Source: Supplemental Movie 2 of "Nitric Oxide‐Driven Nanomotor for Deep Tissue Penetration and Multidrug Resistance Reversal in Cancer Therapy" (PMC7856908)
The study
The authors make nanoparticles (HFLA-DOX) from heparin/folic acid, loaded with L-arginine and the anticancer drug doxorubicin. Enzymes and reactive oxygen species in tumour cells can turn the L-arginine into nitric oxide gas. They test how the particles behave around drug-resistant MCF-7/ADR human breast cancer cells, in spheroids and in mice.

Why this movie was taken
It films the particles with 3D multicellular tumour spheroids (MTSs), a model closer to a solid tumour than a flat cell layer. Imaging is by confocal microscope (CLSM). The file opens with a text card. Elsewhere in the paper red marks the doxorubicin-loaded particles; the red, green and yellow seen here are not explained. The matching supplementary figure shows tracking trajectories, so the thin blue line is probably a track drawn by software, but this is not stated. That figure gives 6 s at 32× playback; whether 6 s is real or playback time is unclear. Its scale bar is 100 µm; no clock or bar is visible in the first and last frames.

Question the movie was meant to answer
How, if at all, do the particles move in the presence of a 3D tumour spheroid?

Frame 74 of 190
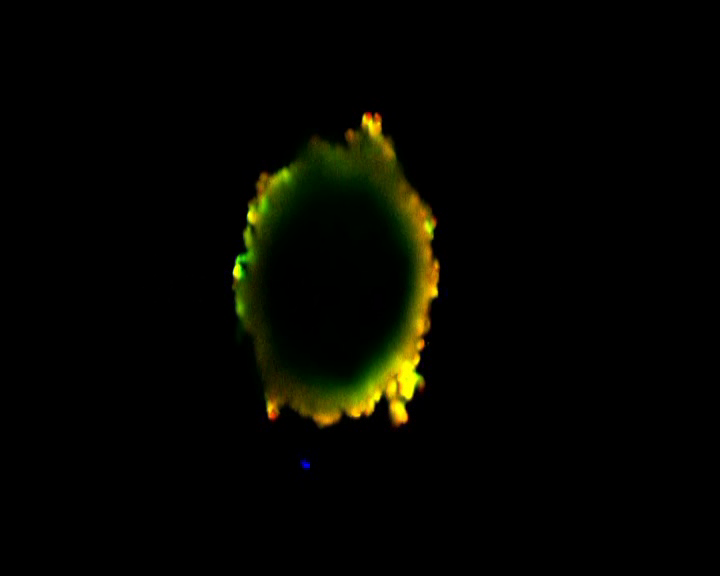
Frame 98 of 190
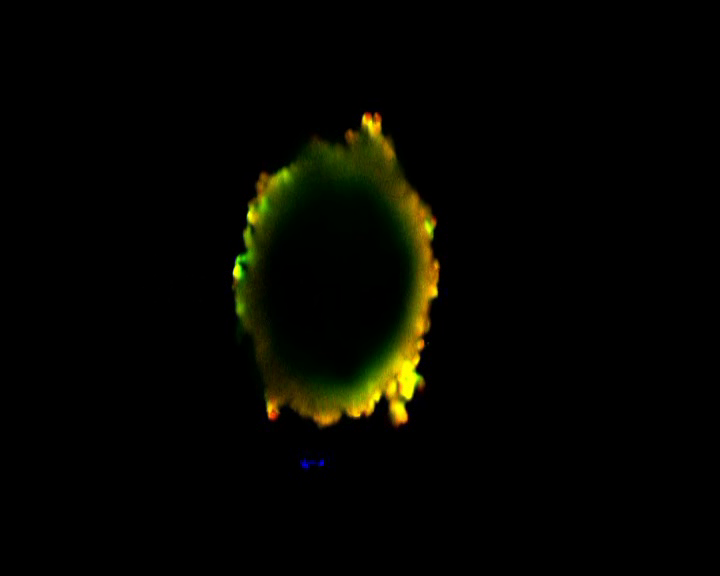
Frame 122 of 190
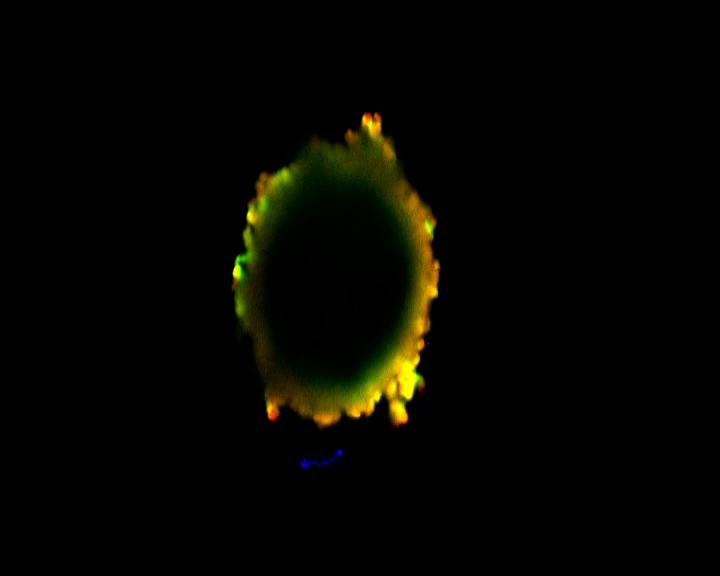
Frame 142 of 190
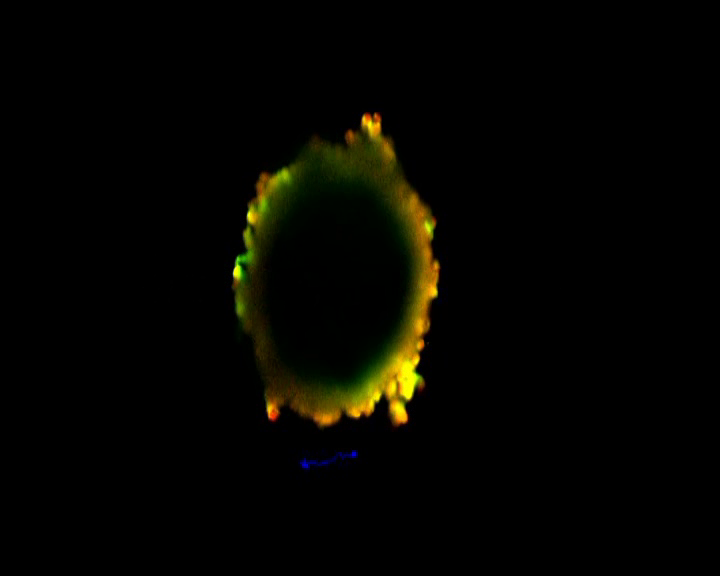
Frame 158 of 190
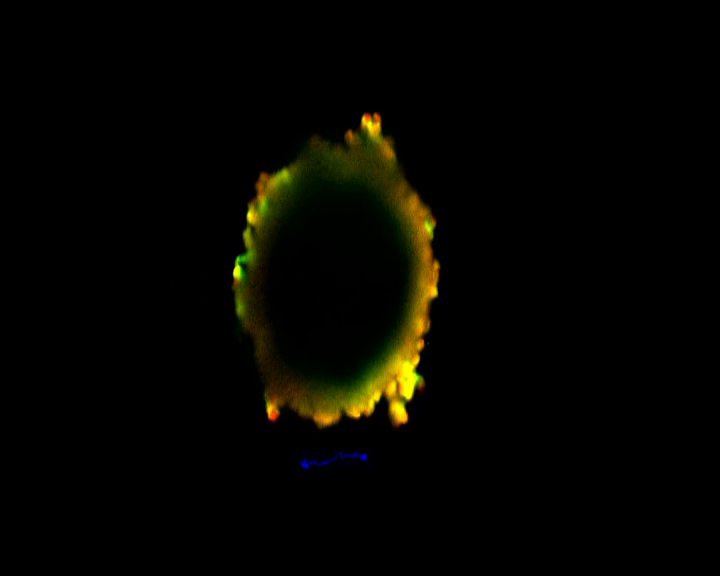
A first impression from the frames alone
Particle switches from confined wandering to a sustained, nearly one-way run. Seen: up to about frame 74 the mark stays in a small knot with reversals. From about frame 82-98 it extends almost entirely one way, ending over a third of a spheroid width from its start. Known: a free particle near 100 nm loses orientation within milliseconds, so lasting direction needs an external bias or a larger, slow-turning aggregate. Inference: nitric oxide release may have begun after a lag, the particle may have detached from a loose tether, or it may have entered a current. A late-onset, single transition is more informative than the motion alone, but one track cannot identify the cause.

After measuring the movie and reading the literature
Tracked mark lingers, then drifts one way
In one clip, one software-drawn mark beside a tumour spheroid lingers for about a third of the clip and then advances mostly one way, but no particle is visible under it and nothing shows whether a current, the tracking itself or self-propulsion caused the change.

What cannot be said comes first. This is one track in one spheroid movie, no inert tracer shares the field, and no particle is visible under the mark. The cause of the change is therefore untested.

What is seen is clear. Among 104 distinct images, the drawn mark creeps at about 0.15 px per image until frame 76 and then advances at about 1.14 px per image, with 94% of 48 visible steps forward. One hinge reduces the misfit elevenfold, diffusion alone never reaches so far in 4000 simulations, and the onset remains when missing images are taken out. The spheroid moves under one pixel, so the stage did not jump. The net shift is 0.38 of the spheroid width.

Several measurements went against a simple reading. The medium is black in all channels, and the faint red under the mark stays at one fixed spot even when the head is missing, as codec bleed would. The head disappears in six gaps during the run. In all three long ones the mark reappears only 0.6 to 1.7 px farther on, less than any fully visible stretch of equal length. An object carried steadily but briefly undetected should have moved on. Either it stalled when it was lost from view, or the drawn progress depends on detection. The late slowing I first measured is tied to these gaps.

Passive transport by an unsteady current remains my leading account, at about 45%: the run is ballistic along one fixed axis and roughly diffusive across it, while 45 nm particles should lose any heading of their own almost at once (inference). A tracking artefact follows at about 35%. Self-propulsion after a lag is not excluded; the paper's 2D control barely moves and NOS inhibition reportedly suppresses motion. But release is plotted over hours, and 0 of 5 other movies show the same single late onset: S1 is stop-and-go, S7 slows, S9 quickens mildly, S3 and S8 show no run.

The paper draws this track in Fig S9B and says only that motion is obvious; Figs S23, S24 and S26 add no timing. Tracks mixing motion types are known, as is convection bending the MSD. The switch is real in the drawing and ordinary in kind. Inert beads in the same field, raw unannotated frames and many tracks would decide its cause.

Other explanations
1. Tracking or display artefact (hand-placed points, identity switch, detection-dependent progress): ~35%, raised after a check. FOR: no independent particle signal; residual red stays at (303,464) even when the head is missing, consistent with codec bleed; progress almost stops whenever the head is missing, 3 of 3 long gaps. AGAINST: position is continuous at the onset, a single identity switch would not give a long steady advance, and 1 of 3 two-image gaps advanced fast (3.35 px; the others 1.37 and 0.13).
2. Nitric oxide propulsion starting after a lag: ~8%. FOR: the paper reports parabolic MSD and loss of motion with NOS inhibitors. AGAINST: fixed heading; release plotted over hours (Fig 1F); no shared late onset in 5 other movies. Test needed, not possible here: many tracks with and without L-arginine or inhibitor beside a spheroid.
3. Large slow-turning or gradient-driven aggregate leaving a tether: ~8%. FOR: an object several um wide could hold a heading (inference). AGAINST: size and attachment not visible.
4. Other or unknown: ~4%. Pure diffusion (0 of 4000) and a stage jump are rejected.

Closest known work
Nearest: PMC5249096 (passages opened), which shows single nanoparticle tracks containing more than one motion type, among confined, normal, anomalous and directed; there in cells, here in medium beside a spheroid. What is left as new is only that setting, in one track.
PMC7856908 (source, opened): same track, timing not discussed.
PMC6744498 (passages opened): simulated convection curves nanomotor MSD upward, and under 50 tracks per sample is unreliable; no onset.
PMC6393443 (passages opened): earlier nitric oxide nanomotor, straight tracks in peroxide, motion around MCF-7 cells; no switch or spheroid in passages read.
PMC9941476 (passages opened): nitric oxide chemotactic nanomotor with gradient-free controls; no onset in passages read.
PMC12376693 (passages opened): 'tethering-relaxing-drilling' is tissue delivery, not a track.
PMC13056362 (abstract only): classifies confined and directed tracks.

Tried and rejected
Stage jump: spheroid drift under 0.7 px, no step. Pure diffusion and constant drift: simulated, do not fit. Particle signal under the mark: excess red proved to be a fixed overlay spot plus spheroid-edge rows; the S1 red search was swamped by cells, though a red spot is seen by eye at the head in S1 frame 150. Late slowing at frame ~167 as a motion change: withdrawn, it depends on gaps. My earlier statement that gaps were continuous and so spoke against a tracker fault: withdrawn, gap advance is abnormally small. S1 tracks from checks were incomplete; a check is used. Absolute speed unsettled: ~0.8-0.9 um/s at 32x, ~25-29 um/s if real time.

